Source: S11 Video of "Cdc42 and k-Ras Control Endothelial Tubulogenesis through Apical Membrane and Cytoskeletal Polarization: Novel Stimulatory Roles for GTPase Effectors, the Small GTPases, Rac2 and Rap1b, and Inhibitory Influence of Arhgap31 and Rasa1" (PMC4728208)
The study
The authors culture human umbilical vein endothelial cells (HUVECs) inside 3D collagen type I gels, an assay for how these cells build tubes with hollow lumens. They use siRNA to lower individual small GTPases, their effectors or their inhibitors, and compare the cells with control siRNA cells.

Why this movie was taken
It belongs to a set of real-time movies, one per siRNA treatment, with control siRNA movies for comparison. Here the cells received siRNA against the small GTPase k-Ras before being suspended as single cells in the gel, in serum-free medium with defined growth factors ("the Factors"). It is a single greyscale panel of transmitted light microscopy (20X objective) with no fluorescent marker. Cells lie at different depths, so some are out of focus. The recording covers 72 h; the video plays at 7.7 frames/s. The interval between frames is not stated, and no clock or scale bar is visible in the frames.

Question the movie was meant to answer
How do endothelial cells treated with k-Ras siRNA behave in a 3D collagen gel over 72 h, alone and with each other, and what structures, if any, do they make?

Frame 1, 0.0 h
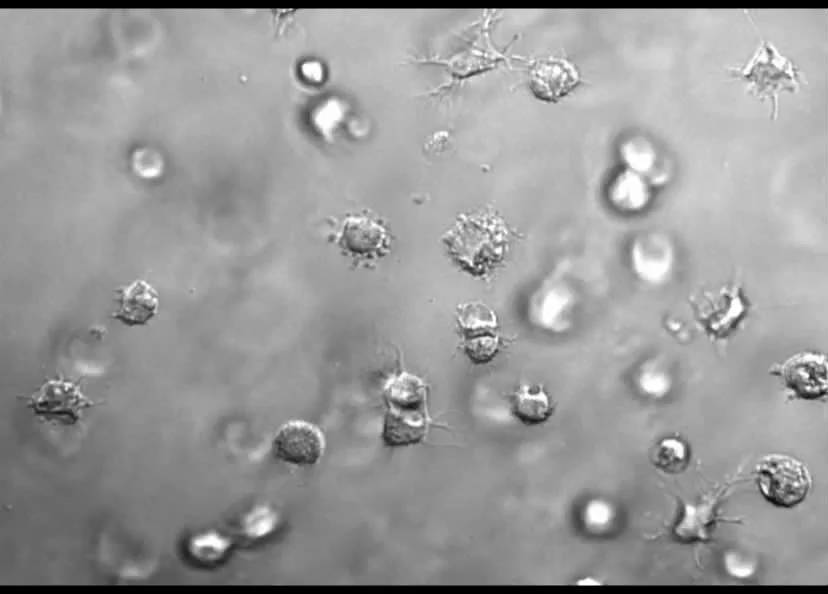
The endothelial cells start as suspended individuals that must build a vessel from scratch inside collagen I. In other work on this assay, HUVECs grip collagen through integrin α2β1, and Cdc42 and Rac1 drive protrusion and the vacuole trafficking that opens a lumen. MT1-MMP clears matrix to make tunnels, and neighbouring cells join into multicellular tubes. k-Ras is a membrane-anchored switch that relays growth-factor and adhesion signals to Raf–MEK–ERK and PI3K; depleting it asks which of these steps need it. Knockdown is not visible here and presumably is partial.

The cells are in an early phase of sensing the matrix. Most are still rounded and separate, but many push short spikes into the collagen all around, and a few, including one next to a round cell, already extend long, branched processes. Adhesion and actin-driven protrusion therefore work in at least these cells. Two pairs press together along a flattened border, either daughters of a division or cells that met by chance. Some cells contain pale, rounded areas that could be vacuoles, though transmitted light cannot separate them from the nucleus or surface relief. No cell has a clear lumen, and no cords or tubes have formed. The bright, blurred bodies are cells at other depths.

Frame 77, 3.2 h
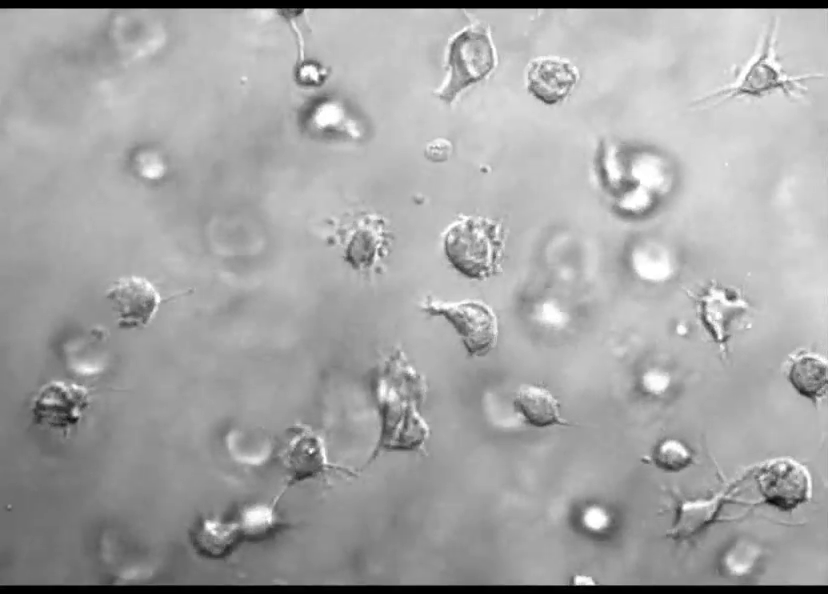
The cells are moving from testing the matrix on all sides to polarising. In several, scattered spikes give way to one or two dominant processes, which suggests that protrusion, probably Rac1/Cdc42-driven actin assembly, is concentrating at one site while contractility withdraws the others. The branched cell beside a round neighbour retracts its branches, separates from it and becomes smooth with one broad tail. A nearly smooth round cell sprouts thin processes, one reaching an adjacent out-of-focus pair.

Paired cells stay together but reorganise. The central pair's flattened border fades as it becomes a comma-shaped body with one leading process; overlapping cells would explain this better than fusion. The larger pair shifts its transverse border lengthwise, extends long spikes, then pulls most back, so its protrusions are still exploratory.

Two neighbouring cells remain ruffled or blebbed without polarising. Early motility and contact therefore persist despite k-Ras siRNA, but no definite lumen is visible; the pale oval in the tailed cell could be its nucleus.

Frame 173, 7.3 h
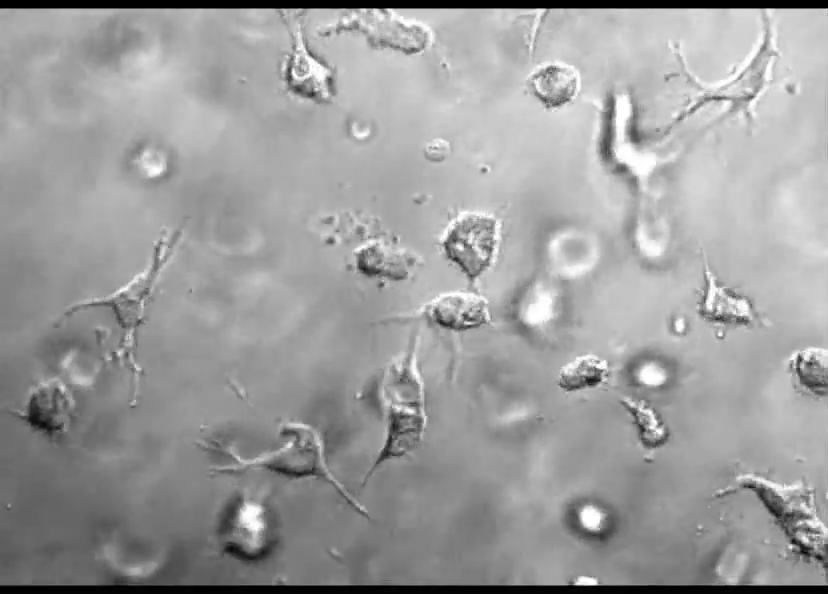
The cells now migrate through the collagen and begin to link up. The small tailed cell near the centre shows a full migration cycle: it withdraws its tail by about 3.5 h, pushes out a thick process roughly 60° round from where the tail had been, its body flows into that process as a rod, and the rear follows until it is compact again. It therefore turns rather than reverses, and protrusion, adhesion and rear contraction are still coordinated despite the siRNA. Its neighbour starts the same cycle: spikes gather into one process whose tip reaches the rod-shaped cell at about 7.0 h, then shortens as its body lengthens toward it.

One of the two blebbed neighbours also polarises, moving off and leaving fragments behind. Other cells spread instead: one previously rounded cell becomes long and branched within the last interval.

The larger pair repeatedly extends and withdraws processes toward the comma-shaped cell. That cell now lies between one of these processes and a short one from the round cell above, making a loose chain, though depth could mimic contact. The pale compartment in the pair could be a vacuole or just a cell body; no convincing lumen or tube is visible.

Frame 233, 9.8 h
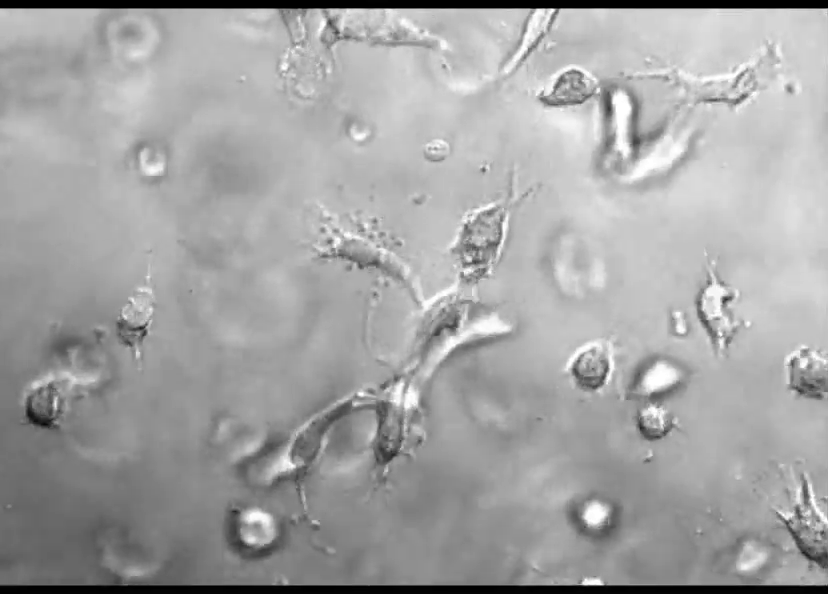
The endothelial cells are assembling: the loose chain becomes a branched, multicellular cord, so k-Ras siRNA has not blocked migration or cell-cell recognition here. The comma-shaped cell lays several parallel processes onto the pair, and its link to the round cell above persists, making real contact more likely than chance overlap. The branched cell beside the pair first withdraws its arms and rounds up, then sends one process to the pair within about an hour, which thickens as the cell body stretches along it. A cell from another depth joins from the opposite side and swings alongside the cord. Last, the cell shedding fragments elongates and reaches the comma-shaped cell.

Such directed joining suggests guidance, probably by traction-aligned collagen or secreted cues, with VE-cadherin then stabilising contacts. By contrast, a distant branched cell retracts and stays compact, though another aims a process at a round neighbour. Near the upper margin, a cell tethered by one process draws its body up that process at about 9.2–9.8 h and leaves a ring of fragments in the collagen, a footprint of its old adhesions. The gap between the joined cells looks like enclosed collagen; no lumen is evident.

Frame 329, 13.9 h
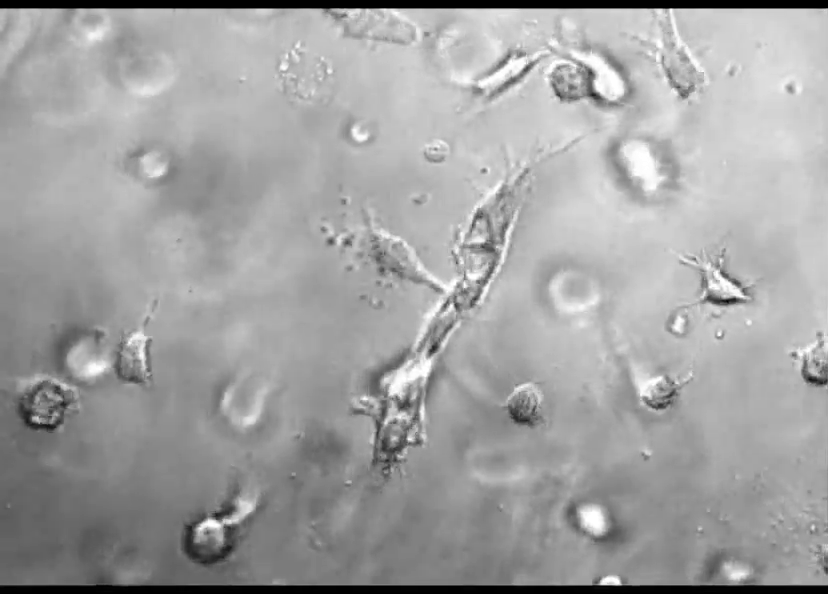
The cord tightens and may be starting to form a lumen. In its upper cells, clear compartments divided by thin partitions become distinct at about 11.8–12.5 h, then persist and change shape inside the cord's outline. They are the best lumen candidates so far. In other work, endothelial vacuoles fuse with each other and with the cell surface to make such spaces, but gaps between overlapping cells remain possible. If they are lumens, residual k-Ras or parallel GTPases could be supporting them.

The cord's uppermost cell meanwhile merges its spikes into one long leading process, as a tip-like cell would. The cell swinging in from another depth aligns with the cord, while the arching cell shortens to a stub against the pair. The gap it enclosed disappears, so that was not a lumen.

Contacts remain reversible: the fragment-shedding cell lets go, probes in another direction, then reattaches by 13.2 h. A nearby round cell creeps toward the cord without joining.

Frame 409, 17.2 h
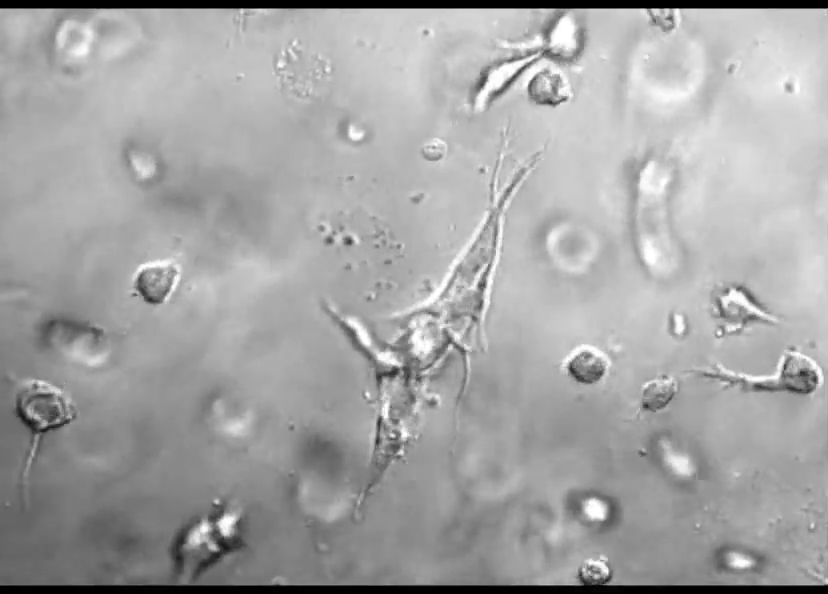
The cord is still recruiting cells and remodelling, but it does not keep its lumen candidates. The upper compartments change shape repeatedly from 13.9 to 16.1 h, reduce to one elongated clear area at 16.7 h, and are gone by 17.2 h, when the upper cells form a tapering body with strong edges. I therefore downgrade my earlier lumen reading: they were probably gaps between sliding, overlapping cells, though unstable vacuoles or a collapsed early lumen remain possible.

The fragment-shedding cell shortens along its attachment and is drawn into the cord by about 16 h, leaving its fragments behind. The cord's middle then thickens. New side processes grow from both flanks, while both ends retract and re-extend, the upper one forking. Invasion and traction thus continue without a stable tube axis.

Outside it, the nearby round cell protrudes away from the cord, migrates off and rounds up, so proximity alone does not ensure recruitment. The cell at the far edge sends a long, branched process toward its neighbours.

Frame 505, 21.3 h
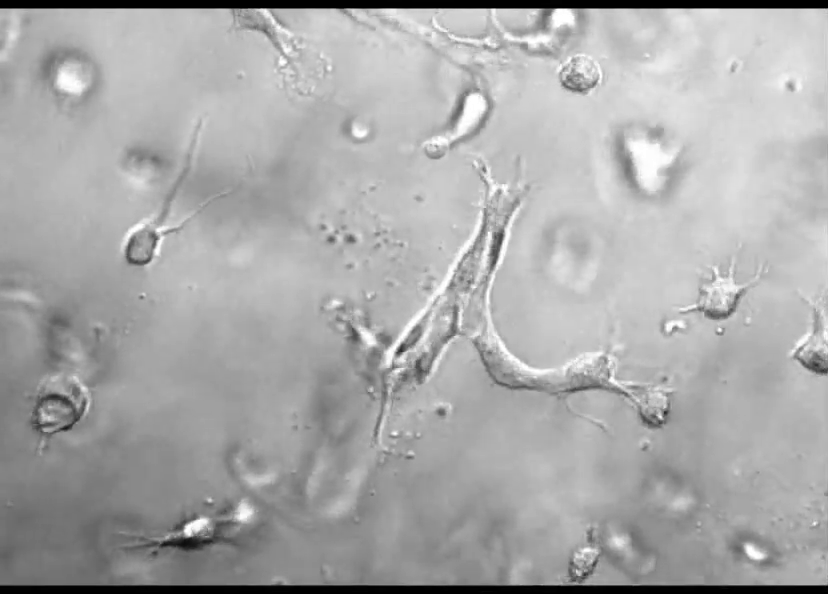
The cord is now reaching out and capturing cells rather than waiting for them to arrive. One prong of its forked upper end lengthens until it appears to touch the lower edge of the upper group at about 18–18.8 h, then lets go by 19.0 h and shrinks back, leaving fine fibres in the collagen. One flank meanwhile probes with a spiked process. By 19.3 h a process with a forked tip extends from there, and by 19.9 h one fork meets a round cell that had not visibly reached toward it. The bridge thickens as cell body probably flows in behind the tip. The captured cell then sends processes onward and flattens into the branch, and by 21.3 h it appears to touch the next cell. Protrusion and contact formation thus remain effective under k-Ras siRNA, though one of the two contacts failed within an hour.

The cord pays for this by remodelling: its lower end thins and withdraws past fragments it had already shed by about 15 h, and the opposite arm loses definition. Long, sharp-edged compartments reappear in its trunk from about 20 h, but overlapping cells could explain them, so no lumen is established.

Elsewhere, an elongated cell separates from the upper group and moves toward the cord, and an isolated cell grows two long processes. The far-edge cell withdraws its exploratory process.

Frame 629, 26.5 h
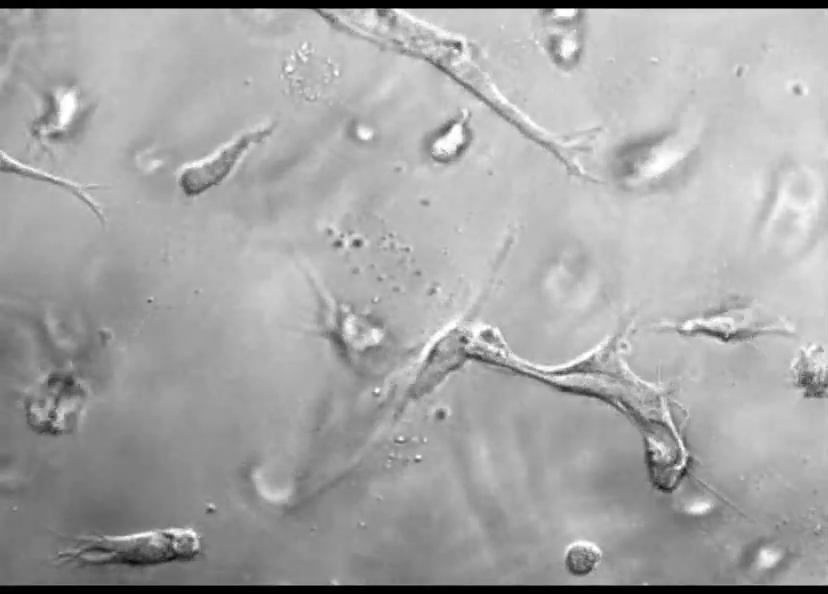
The cord is relocating instead of stabilising: cells leave its old trunk and accumulate along the recently captured branch. The upper arm lengthens as a long process descends from the upper group; their tips meet at about 22.3 h and look continuous until 22.9 h. By 23.2 h the arm has let go, and it collapses into the junction within about a quarter of an hour, while the upper process stays in place. The cord's own contraction therefore probably broke the contact. The arm briefly re-extends at about 24 h before collapsing again. The trunk's sharp-edged compartments vanish with it, favouring overlapping cells over lumen. The arm on the opposite flank becomes a separate, spiky cell.

Meanwhile the branch advances and widens at its far end while its neck thins, consistent with cell bodies moving outward. New compartments there remain ambiguous. The isolated spiky cell reaches its far neighbour at 23.0 h, withdraws, then reverses polarity toward a side process from the branch; by 26.5 h they nearly meet.

The upper group's process thickens and forks at its tip, so invasion persists under k-Ras siRNA; what is missing so far is lasting junctions and a defined lumen.

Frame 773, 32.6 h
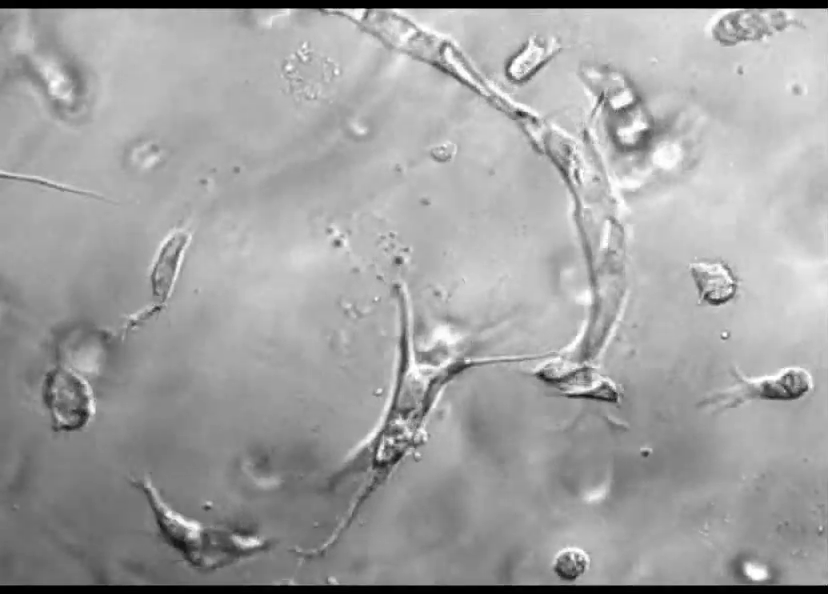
The two cell groups have now joined, making the longest multicellular structure so far. The upper group's leading process keeps advancing toward the branch's side process. By 28.6 h thin extensions bridge the gap, and by 29.6 h one curved edge runs between them. The bridge broadens by 30.6 h and still holds at 32.6 h, so it has lasted about four hours against less than one for the contact at 22.3–23.2 h, probably because cell bodies moved in; whether the junctions matured cannot be seen. From about 32.2 h the top of the arm also puts out a short process pointing away from the branch.

The arm now has smooth, parallel borders with pale compartments between them, its most tube-like form yet. A flattened cell or matrix tunnel could look the same, so a lumen remains unproven.

The captured branch meanwhile empties in both directions. Its far cells are drawn into the base of the new arm, others return to the old trunk, and the neck thins to a thread, so the outward shift reverses. The spiky flank cell apparently rejoins the trunk around 29.6 h, while the cell that nearly met the branch withdraws and stays separate. Under k-Ras siRNA, cells can still fuse cords while remodelling them.

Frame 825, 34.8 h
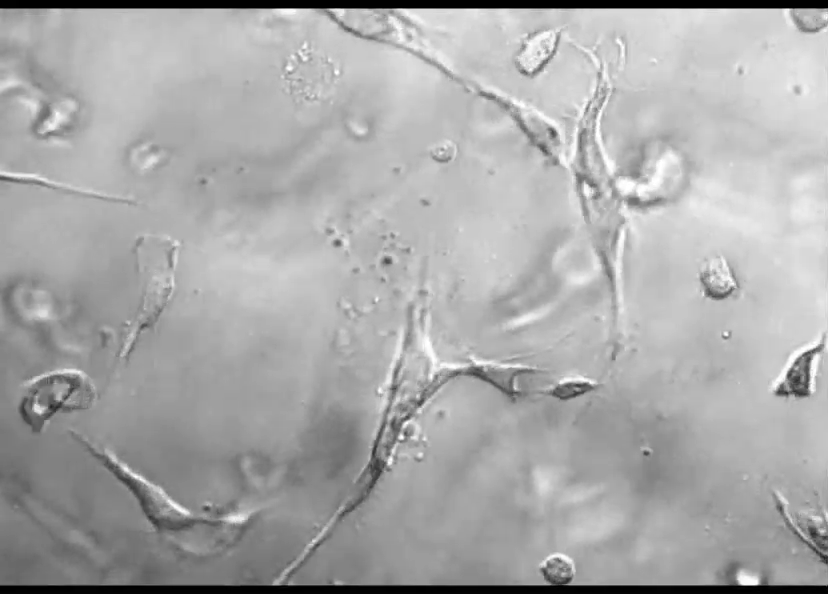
The junction between the two cell groups fails. The cell that formed most of the arm reverses polarity: the short process already pointing away from the branch lengthens and is forked by 34.8 h, while from about 33.3 h the cell body draws back from the branch toward it. Its rear narrows to a tail that still touches the branch at 34.6 h, then detaches by 34.8 h. Actomyosin contraction probably outpulled the remaining adhesion. The arm's parallel borders collapse with this cell's departure, so they more likely outlined a flattened, migrating cell than a stable lumen. A small, round clear spot stays in the withdrawing cell body from 33.3 h and could be a vacuole.

The upper cord also thins and loses its pale compartments, and its link to the departing cell narrows to strands at about 34.1 h before closing up again. The branch's end cells shift back toward the trunk, thickening its neck, while the trunk's lower end extends far into the collagen. Under k-Ras siRNA, invasion remains vigorous, but this connection and its tube-like form do not last.

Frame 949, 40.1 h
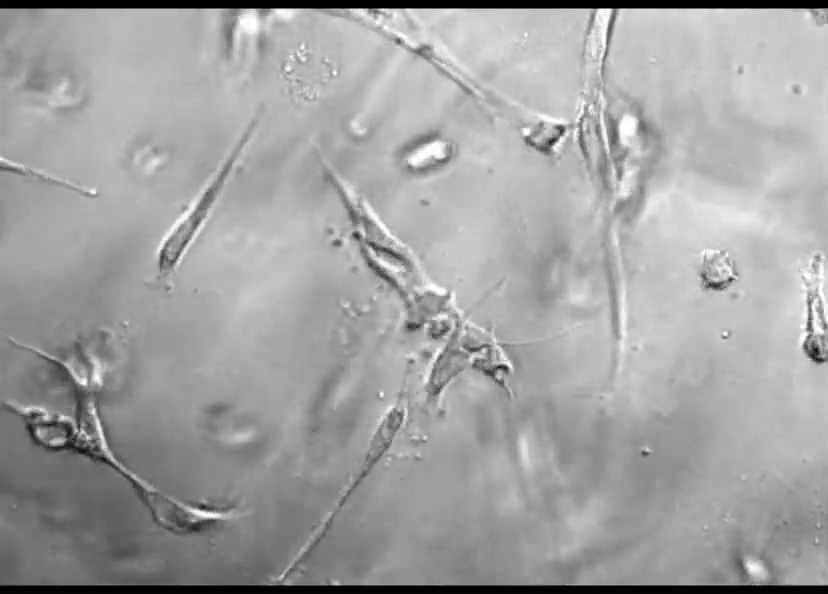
The cord is breaking down into migrating cells while a new assembly forms elsewhere. Its branch shortens to a spiky stub as a process probes from the opposite side of the trunk at 36.5 h, becoming a thick arm by 37.4 h, so cells have probably redirected protrusion and drawn the branch in. The trunk's lower part narrows into a bipolar cell, nearly separated by 40.1 h. The arm's sharp oval compartment is new, so it cannot yet be called a lumen.

The cell that let go of the branch protrudes back almost at once: its free end spreads a forked foot by 35.3 h and grows into a long process past the shrinking branch without visibly joining it, then shortens after 39.2 h. A rounded cell crosses the upper cord between about 35.9 and 38.4 h, probably at another depth, and leaves on the far side unjoined. Two left-hand cells touch at about 35.5 h and again at 38.3 h, briefly each time.

Near the lower-left edge, however, a round cell and an elongated cell join by about 36.1–36.5 h and stay linked. The round one has shown a sharp-rimmed pale centre, on and off, since about 16 h while still alone, so an intracellular vacuole is possible, although a nucleus or the relief of a rounded cell could look alike. Recruitment thus continues under k-Ras siRNA, but lasting tube architecture does not follow.

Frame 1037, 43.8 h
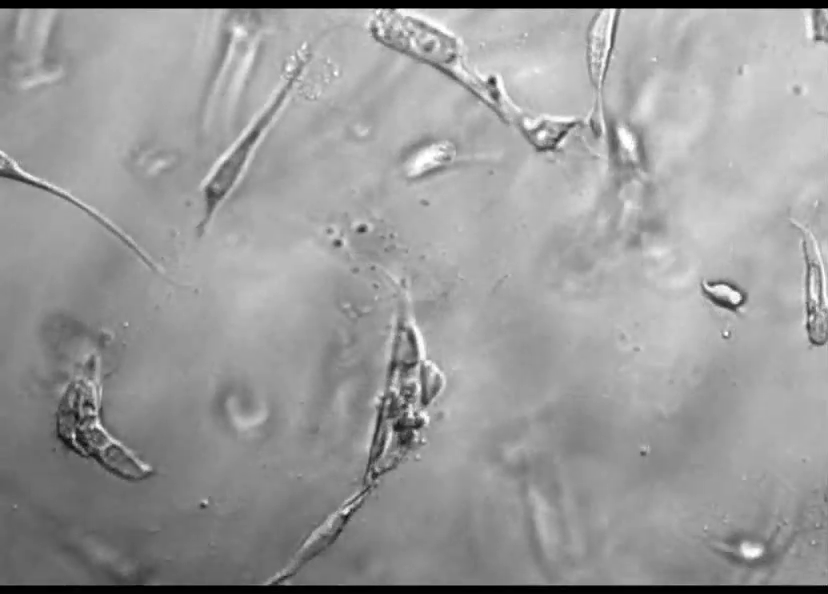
The endothelial assemblies now contract into compact clusters instead of lengthening into tubes. The central cord's upper arm keeps its length until about 41.3 h, then pulls into the junction by 41.9 h, and its oval compartment is already gone at 40.7 h, arguing against a stable lumen. The branch stub also withdraws, despite brief spiky re-extension. The bipolar cell, which looked nearly separated, is firmly rejoined by 41.3 h, so cells pack into a dense knot tapering into it.

At lower left, the elongated cell's far end, possibly a second cell, rounds into a compact body with two clear compartments at about 41.5–42.0 h. The thin strand holding it then thickens and shortens, and the body is drawn against the cells at the other end by 43.1 h. This contact, unlike many earlier ones, survives pulling, probably through actomyosin traction on cadherin junctions. Pale compartments in both clusters could be overlapping cell bodies or vacuoles.

The upper group's long process collapses within about an hour after 40.7 h; a neighbouring cell separates, then reconnects by about 42.8 h. Elsewhere, the left-edge cell extends a long process, so invasion persists under k-Ras siRNA, without a definite lumen.

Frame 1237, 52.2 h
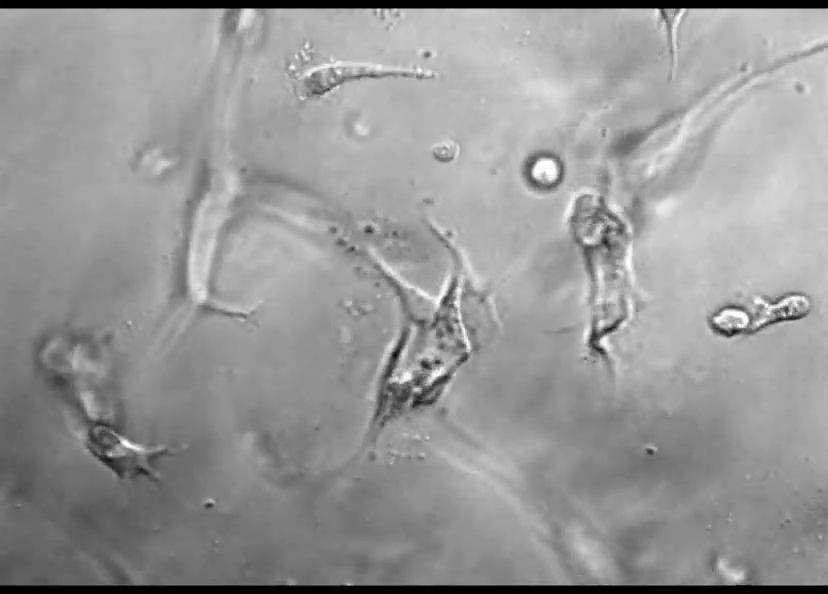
The clusters are not an end state: the cells contract, then protrude again in new directions. The central knot pulls in its upper arm by 46.6 h, grows another by 49.4 h, and by 52.2 h flattens into a body with several arms. Its sharp-edged compartments at 49.4 h are lost by then, so they again look transient rather than luminal. The upper group parts from its neighbour by about 46 h, pulls in its rear and travels toward the centre, shortening into a stout body. Clear, partitioned compartments stay inside its parallel borders from 43.8 h to about 49 h while it moves, so vacuoles or a short-lived lumen are possible there, but so are overlapping cells. The tailed cell, whose tip had reached the ring of fragments another cell left at about 9.7 h, collapses onto that ring by 46.6 h and repolarises along a different axis, probably through contraction followed by renewed local actin assembly.

Contacts still vary. The bright round cell reaches the upper group, overlaps it at 50.8 h, then rounds up apart, whereas two right-hand cells meet by about 51 h.

One exception is an out-of-focus, branched structure at upper left. It has parallel borders throughout the interval while its tip advances, so it could be a tube, but equally a cord or matrix tunnel.

